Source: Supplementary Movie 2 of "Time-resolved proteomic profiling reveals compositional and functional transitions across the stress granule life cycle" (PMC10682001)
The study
The authors profile the proteins of stress granules, membrane-less cytoplasmic bodies, in cultured human U2OS cells under stress, and test whether non-muscle myosin II, an actin-associated motor, plays a part in the granules.

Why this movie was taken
It compares two forms of MYL9, the myosin regulatory subunit. Left panel: cells transfected with MYL9 T18D/S19D, a phosphomimetic of the activating phosphorylation sites. Right panel: wild-type MYL9. All cells stably express EGFP-G3BP1 (green), a stress granule marker; nuclei are stained with Hoechst 33342 (blue). Both MYL9 forms carry mCherry, presumably the red/orange signal; only cells with low mCherry were used for counting. Osmotic stress (0.2 M NaCl) was added immediately before imaging. Live spinning-disk confocal at 37 °C, one image every 2 min according to the methods; printed clock 00:00 to 01:00 (h). Scale bar 30 µm. Some file frames are repeats.

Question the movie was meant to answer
Does the form of MYL9 expressed make any difference to G3BP1 granules during osmotic stress, in number or timing?

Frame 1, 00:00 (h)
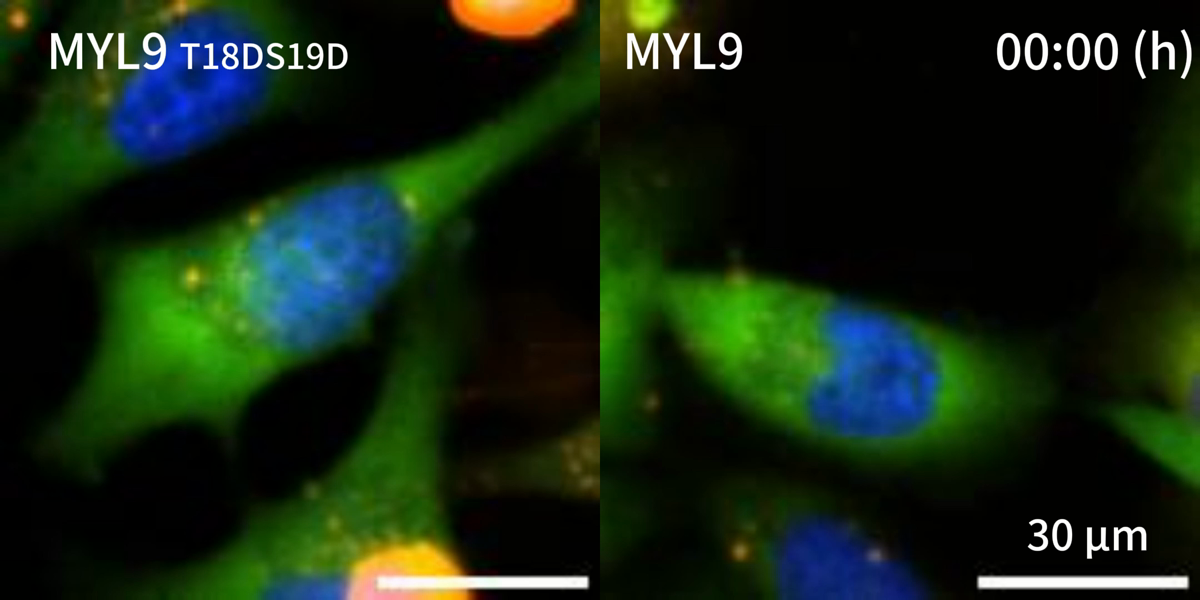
These U2OS cells have not yet answered the salt. EGFP-G3BP1 is spread through the cytoplasm of both the MYL9 T18D/S19D and wild-type cells with no clear granules, so both start from a similar dispersed state. It is clearly lower over the wild-type nucleus, but nearly as strong over the phosphomimetic nucleus as beside it, probably because the focal plane there includes cytoplasm above or below the nucleus; the two cells may not be sectioned alike.

G3BP1 is an RNA-binding protein that normally stays soluble while mRNAs are occupied by ribosomes. From other work, when translation stalls, exposed mRNA can bridge G3BP1 dimers into granules. Hypertonic stress may need this less: sorbitol-treated U2OS cells still make granules without G3BP1 and G3BP2 (PMC8712688). Here G3BP1 is safest read as a marker. NaCl should draw water out of the cells, and the resulting crowding favours condensation.

MYL9 is the regulatory light chain of non-muscle myosin II. Phosphorylation at T18 and S19 unfolds the motor, letting it assemble into filaments and pull on actin; the aspartates partly imitate that active state. The experiment asks whether this bias changes when granules form or how many appear, probably alongside endogenous light chain.

The small puncta near the nuclei are mainly mCherry-rich and present before any response, so they are probably tagged-protein aggregates or lysosomal deposits and should not be counted as granules. The few intensely mCherry-loaded, rounded bodies are probably strong overexpressers or dying cells, unsuitable for the comparison.

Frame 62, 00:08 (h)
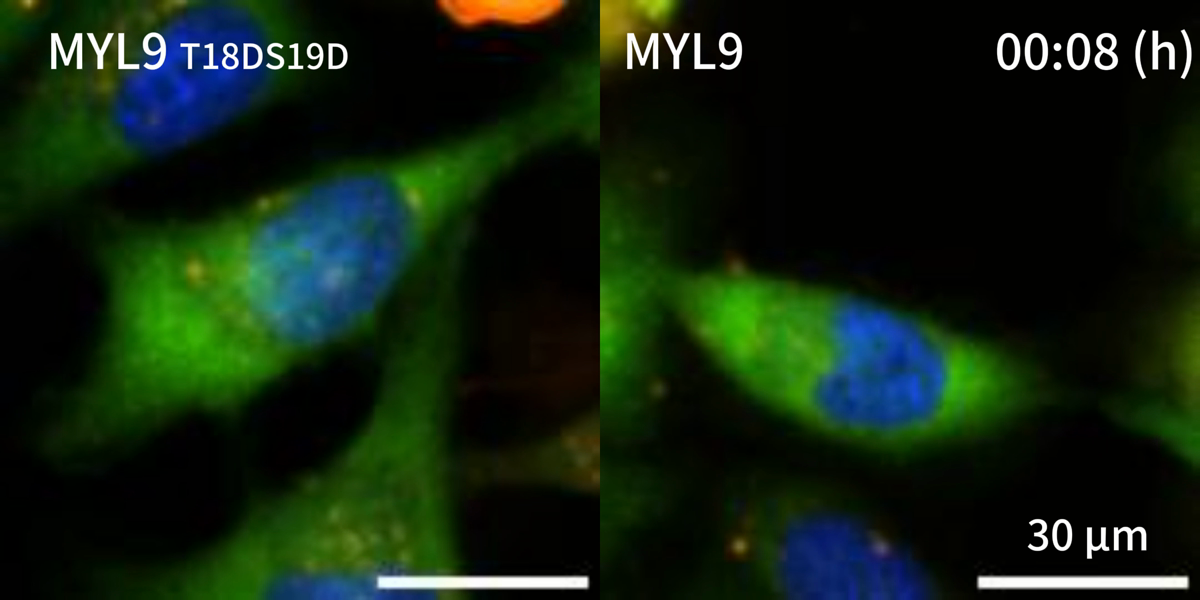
The cells are in the lag before condensation: eight minutes into hypertonic salt, EGFP-G3BP1 is still mostly dispersed in both the T18D/S19D and wild-type MYL9 cells, with no distinct granules. The phosphomimetic cell's cytoplasm has become faintly mottled by 00:08, which could be the first small G3BP1–RNA clusters, but it is too close to image noise to count as a lead over wild type.

Water loss is suggested only in the wild-type cell. Its nuclear area falls by about 6%, its cytoplasmic EGFP-G3BP1 brightens by about 10%, and thin extensions of neighbouring cells have narrowed or dimmed, as expected if shrinkage concentrates G3BP1. The phosphomimetic cell shows neither sign: its nucleus keeps its area and its EGFP falls slightly. A flat image misses loss of cell height, and a focus change or bleaching could hide or mimic these shifts, so shrinkage is not established as the trigger, and the wild-type cell's apparent concentration has not yet produced granules.

The intensely mCherry-loaded body over the lower phosphomimetic cell is gone by 00:04, leaving that cell and its older mCherry-positive puncta in place. Such abrupt loss fits a loosely attached, probably dying cell that drifted away, rather than a granule response.

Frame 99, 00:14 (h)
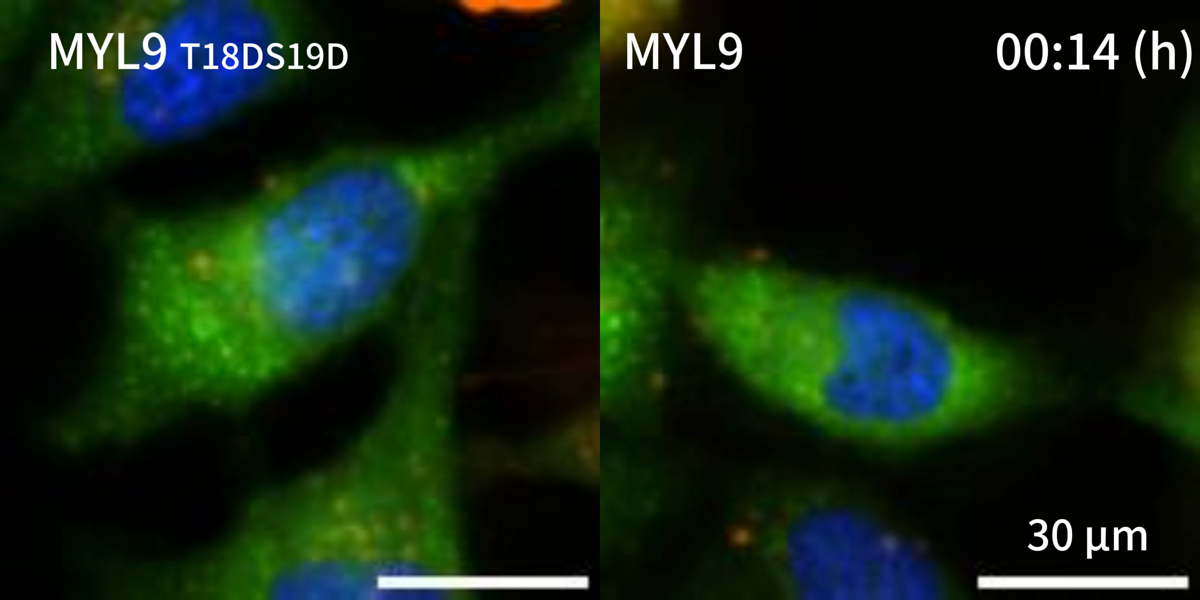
The phosphomimetic cell has crossed the threshold for condensation. Its EGFP-G3BP1 is only slightly uneven at 00:10, forms recognisable fine puncta by 00:12, and by 00:14 has many small granules across the cytoplasm, including the arm beyond the nucleus. Near-simultaneous appearance at scattered sites suggests that many G3BP1–RNA clusters nucleate locally, rather than one body growing and spreading. Much G3BP1 remains dispersed between them, so recruitment is incomplete. These puncta lack the obvious mCherry of the older deposits.

The central wild-type MYL9 cell is still mostly diffuse, with at most faint graininess, while its tapered end draws back slightly, consistent with continued shrinkage. The phosphomimetic cell therefore leads by at least a few minutes. However, a neighbour at the edge of the wild-type field also has clear puncta by 00:12. Active myosin could promote nucleation, but cell-to-cell variation in G3BP1 level, water loss or focal plane could also explain the lead, and the neighbour may not express tagged MYL9.

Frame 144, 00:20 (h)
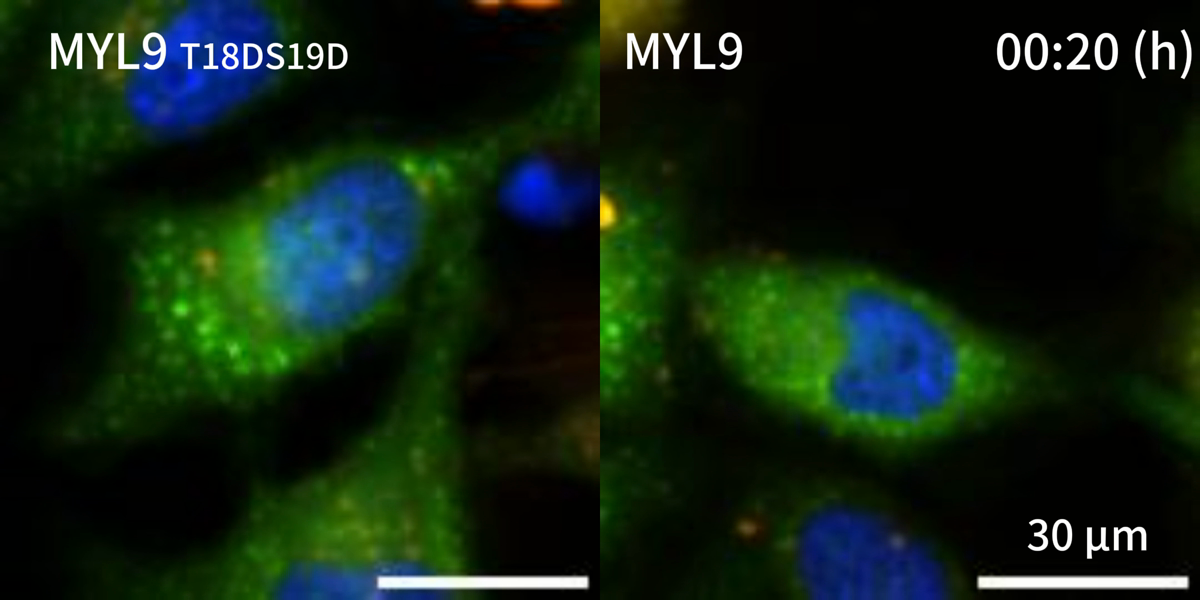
The phosphomimetic cell has moved from nucleation to granule growth. Between 00:14 and 00:20 its G3BP1 puncta become brighter and more distinct while the cytoplasm between them dims by about a tenth, as expected if granules draw on the soluble pool; some dimming could be bleaching or focus. Capture of more G3BP1–RNA and fusion of neighbours could both enlarge them, but no single fusion can be followed here. The granules are most prominent in the outer cytoplasm and the arm beyond the nucleus, with a smoother zone beside and partly over the nucleus.

The central wild-type MYL9 cell now begins to condense: it is grainy at 00:16 and has recognisable fine puncta by about 00:18, yet at 00:20 they remain small and faint against abundant dispersed G3BP1. It therefore trails by roughly six minutes, and its granules are less mature.

The lower cell in the phosphomimetic field keeps most of its G3BP1 dispersed, but it too has gained fine puncta, mainly along its edge and extension, from about 00:14. It is thus not clearly later than its neighbour, but condenses far less. Its mCherry is at least as strong relative to EGFP, so it probably does express the mutant; expressing this form is then not enough for strong condensation, and cell-to-cell variation remains a serious alternative to a myosin effect.

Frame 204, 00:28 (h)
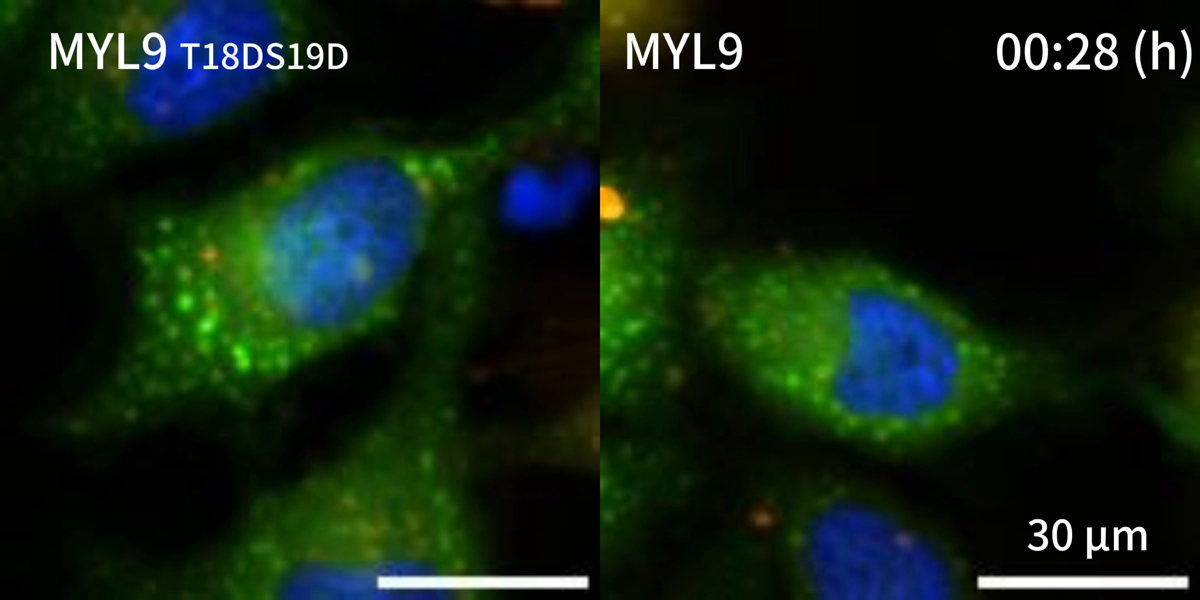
The wild-type MYL9 cell now condenses in earnest, so it is delayed rather than unable to form granules. Between 00:20 and 00:24 its faint graininess resolves into discrete EGFP-G3BP1 puncta in the cytoplasm around the nucleus and toward the tapered end, and by 00:28 they are brighter and more widespread. They remain fainter than those in the phosphomimetic cell, resembling that cell's state near 00:14–00:16.

The phosphomimetic cell is still growing its granules, at least as fast as wild type, though more slowly than before 00:20. Most keep their places while their contrast rises and the set of strong granules enlarges. Two neighbouring granules near its lower edge, separate at 00:24, appear as one brighter, oblong body at 00:26. They probably fused: they had drawn close beforehand, although optical overlap cannot be fully excluded. Coalescence therefore adds to recruitment here, as liquid-like condensates would allow.

Both cells retain a smoother zone beside the nucleus, where crowded organelles such as the Golgi may leave less room for granules, or greater cell thickness may blur them. The lower cell in the phosphomimetic field still has only sparse, faint puncta, while the wild-type field's edge neighbour is well granulated. The spread within each field therefore still rivals the difference between MYL9 forms.

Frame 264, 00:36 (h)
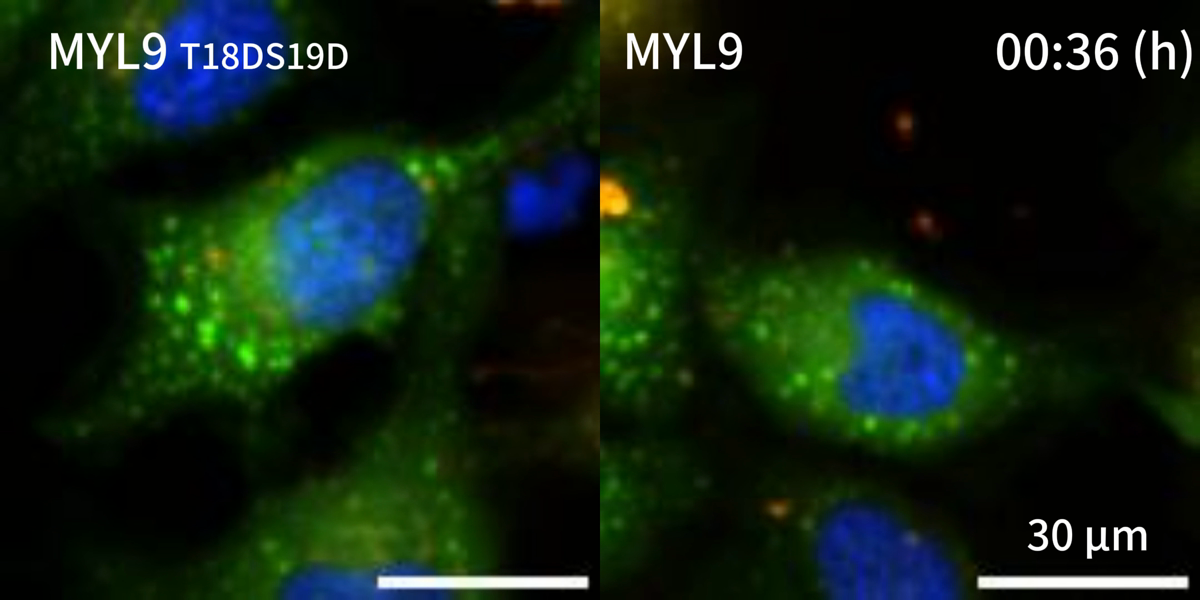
The wild-type MYL9 cell is strengthening the granules it has rather than making many new ones. Between 00:28 and 00:36 its number of detectable G3BP1 puncta stays about the same, but the strongest brighten by roughly a quarter around the nucleus and toward both ends, while the haze between them falls slightly. Continued recruitment from the dispersed pool is the simplest reading. Some fine puncta away from the nucleus become harder to see, so fusion or transfer from small condensates to larger ones may contribute; two-minute sampling cannot separate these, and a slight focus change may add to it.

The T18D/S19D cell is close to a plateau: its main granules keep their positions and their contrast rises only slightly. The gap between the cells is nevertheless not clearly closing, because wild type gains only a little more over these minutes. Timing differs between them, but extent may differ too. The lower cell in the phosphomimetic field still holds mostly dispersed G3BP1 with sparse puncta.

The mCherry specks that appear beside the wild-type cell at 00:32, lie over its end at 00:34 and sit in cell-free space by 00:36 are probably drifting debris, not granules.

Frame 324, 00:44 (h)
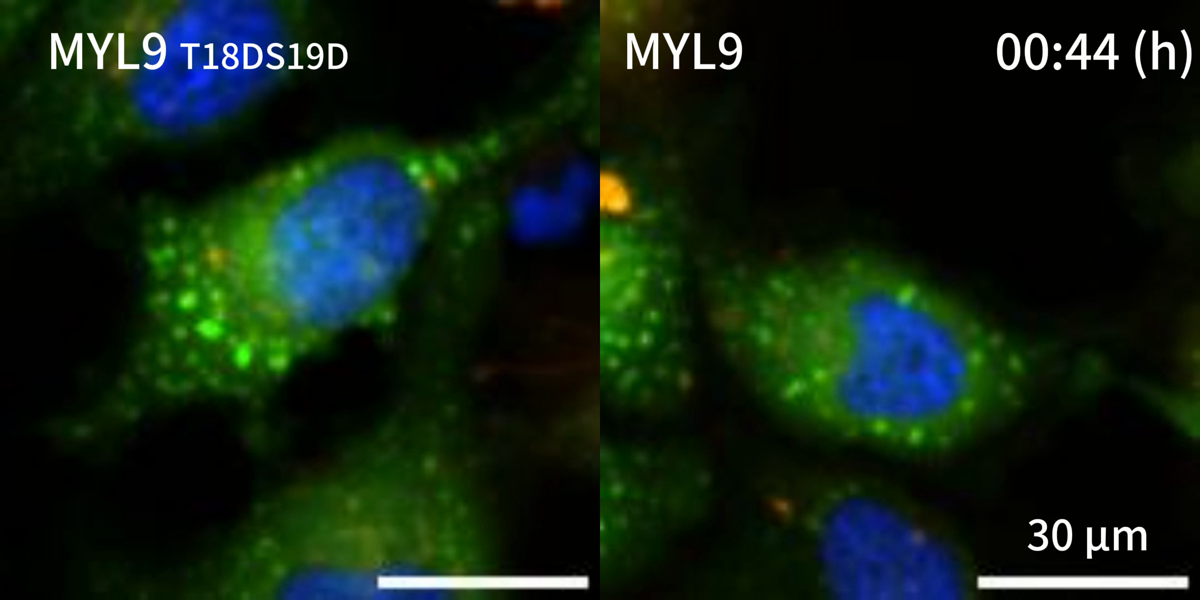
Both cells have slowed to a near-steady state, so little new condensation is under way. The phosphomimetic cell is still coarsening by fusion: two touching granules in the cluster near its lower edge, seen as an elongated pair at 00:36, become one compact body by 00:42. The combined EGFP-G3BP1 signal there changes little as they join, as expected when two condensates merge rather than when new material arrives. The cytoplasm between granules does not clear further; its dispersed EGFP even rises a little.

The wild-type MYL9 cell keeps roughly the same number of modest granules around its nucleus and toward its ends, and its strongest have stopped brightening. Its condensation has therefore levelled off before it matches the phosphomimetic cell, so in this pair the extent may differ as well as the timing. Active myosin might help bring granules together through actin, but differing G3BP1 levels could also set the plateau. The lower phosphomimetic-field cell remains mostly diffuse, so that caution stands.

In the faint thread between the wild-type cell's narrow end and its neighbour, a small G3BP1-containing swelling appears by 00:44. Beading of a thinning cell process is the likely cause.

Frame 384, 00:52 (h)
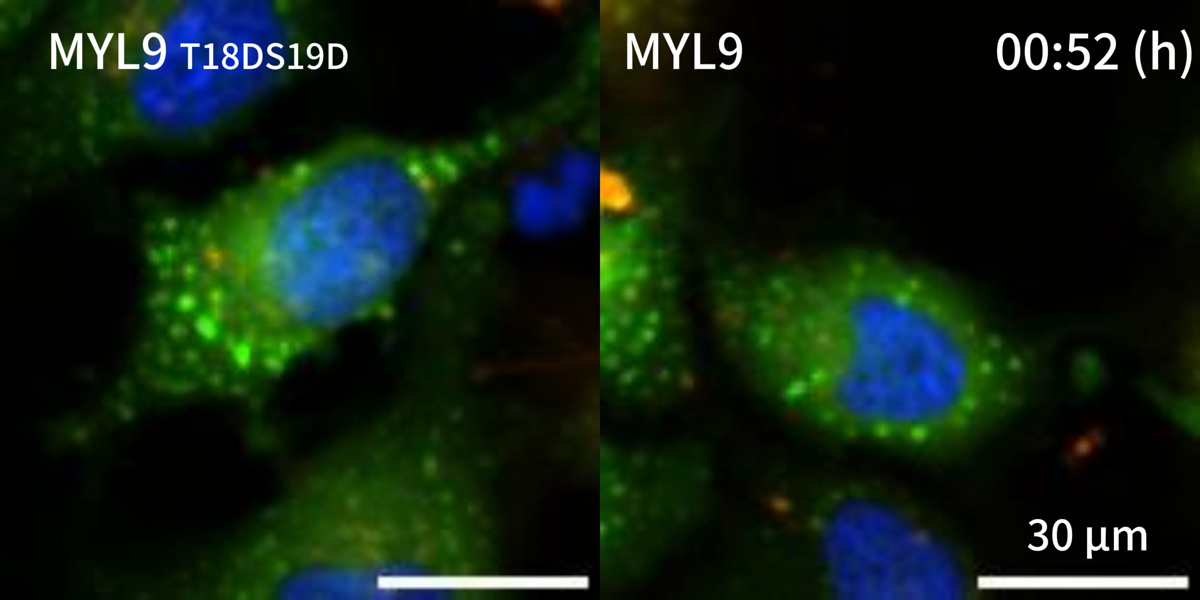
Both cells are holding their granules at a near-plateau, with neither clear new nucleation nor dissolution. In the phosphomimetic cell, the G3BP1 granules in the outer cytoplasm and the arm keep nearly the same arrangement from 00:44 to 00:52, with only small shifts among the crowded bodies near the lower edge. With the salt still present, exchange of G3BP1 and RNA into and out of granules is probably close to balance. Any volume recovery has not been enough to reverse condensation.

The wild-type MYL9 cell also keeps its granules. A small group beside the nucleus grows steadily brighter and more closely packed by 00:52, suggesting slow local coarsening or clustering, although a slight focus change could add to it. Its granules remain dimmer than the phosphomimetic cell's, so the gap persists without widening. The lower cell in the phosphomimetic field remains mostly diffuse, so this pair alone cannot assign the gap to myosin.

The swelling beyond the wild-type cell's narrow end brightens and rounds up in place while the thread around it fades, so by 00:52 it looks isolated. That sequence fits a process thinning into a bead or fragment as the cells pull in, better than debris drifting past.

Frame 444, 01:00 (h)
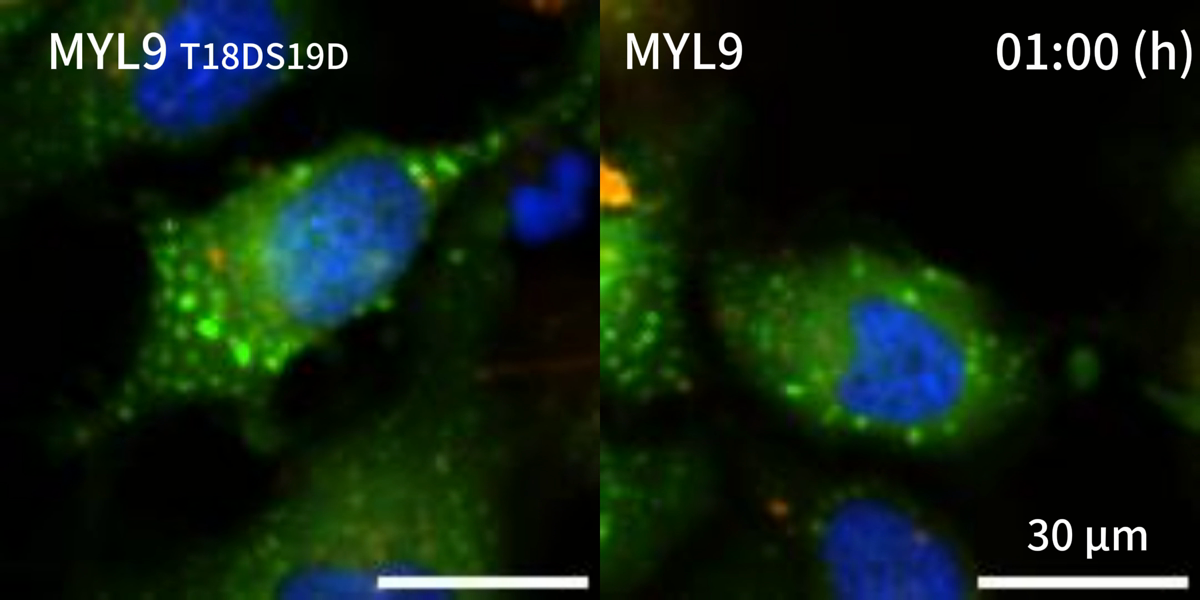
Both cells end the hour with their granules still assembled, the phosphomimetic cell almost static in pattern and the wild-type MYL9 cell only rearranging. From 00:52 to 01:00 the T18D/S19D cell keeps its bright G3BP1 granules in the outer cytoplasm and arm in nearly the same places, as expected if crowded cytoplasm restricts their movement. Its outline has kept drawing in: since 00:22 the main body has lost roughly an eighth of its projected area while EGFP between granules has risen by about a fifth. The soluble pool is therefore not being visibly drained; contraction or thickening of the cell probably concentrates it.

In the wild-type cell, discrete granules at the tapered end are clear until 00:56, then fade by 00:58–01:00, while a row stands out against the nuclear edge. Slight retraction could carry granules inward, although a focus shift could contribute. The group beside the nucleus flickers slightly at 00:54 but is as bright or brighter at 01:00 than at 00:52, so its local coarsening persists. The margin above the nucleus bulges outward with a granule near its rim.

In this pair, the phosphomimetic cell condensed earlier and ended with brighter granules, including a few larger merged bodies. This is compatible with active myosin promoting assembly, but neighbours vary as widely, so the claim rests on counts across many low-mCherry cells.

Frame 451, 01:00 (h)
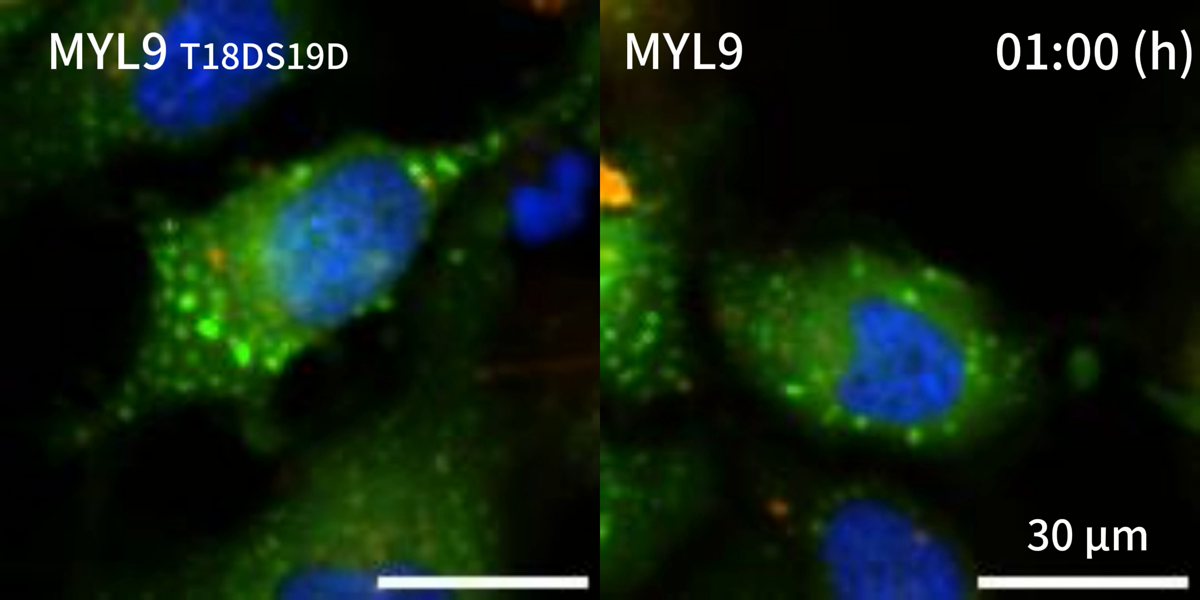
The cells show no new behaviour here: the clock stays at 01:00 and every G3BP1 granule in both the phosphomimetic and wild-type MYL9 cells is unchanged, so these are repeats of the last time point. This stillness is therefore not further evidence that the granules are stable; that rests on the slow change seen between 00:44 and 01:00.

The last state remains one of assembled granules under continuing salt, brighter and partly merged in the T18D/S19D cell, dimmer in the wild-type cell. The dispersed G3BP1 is not more abundant in the wild-type cell; a substantial haze persists in both. Because the salt is never washed out, the movie cannot show whether either MYL9 form alters granule disassembly.

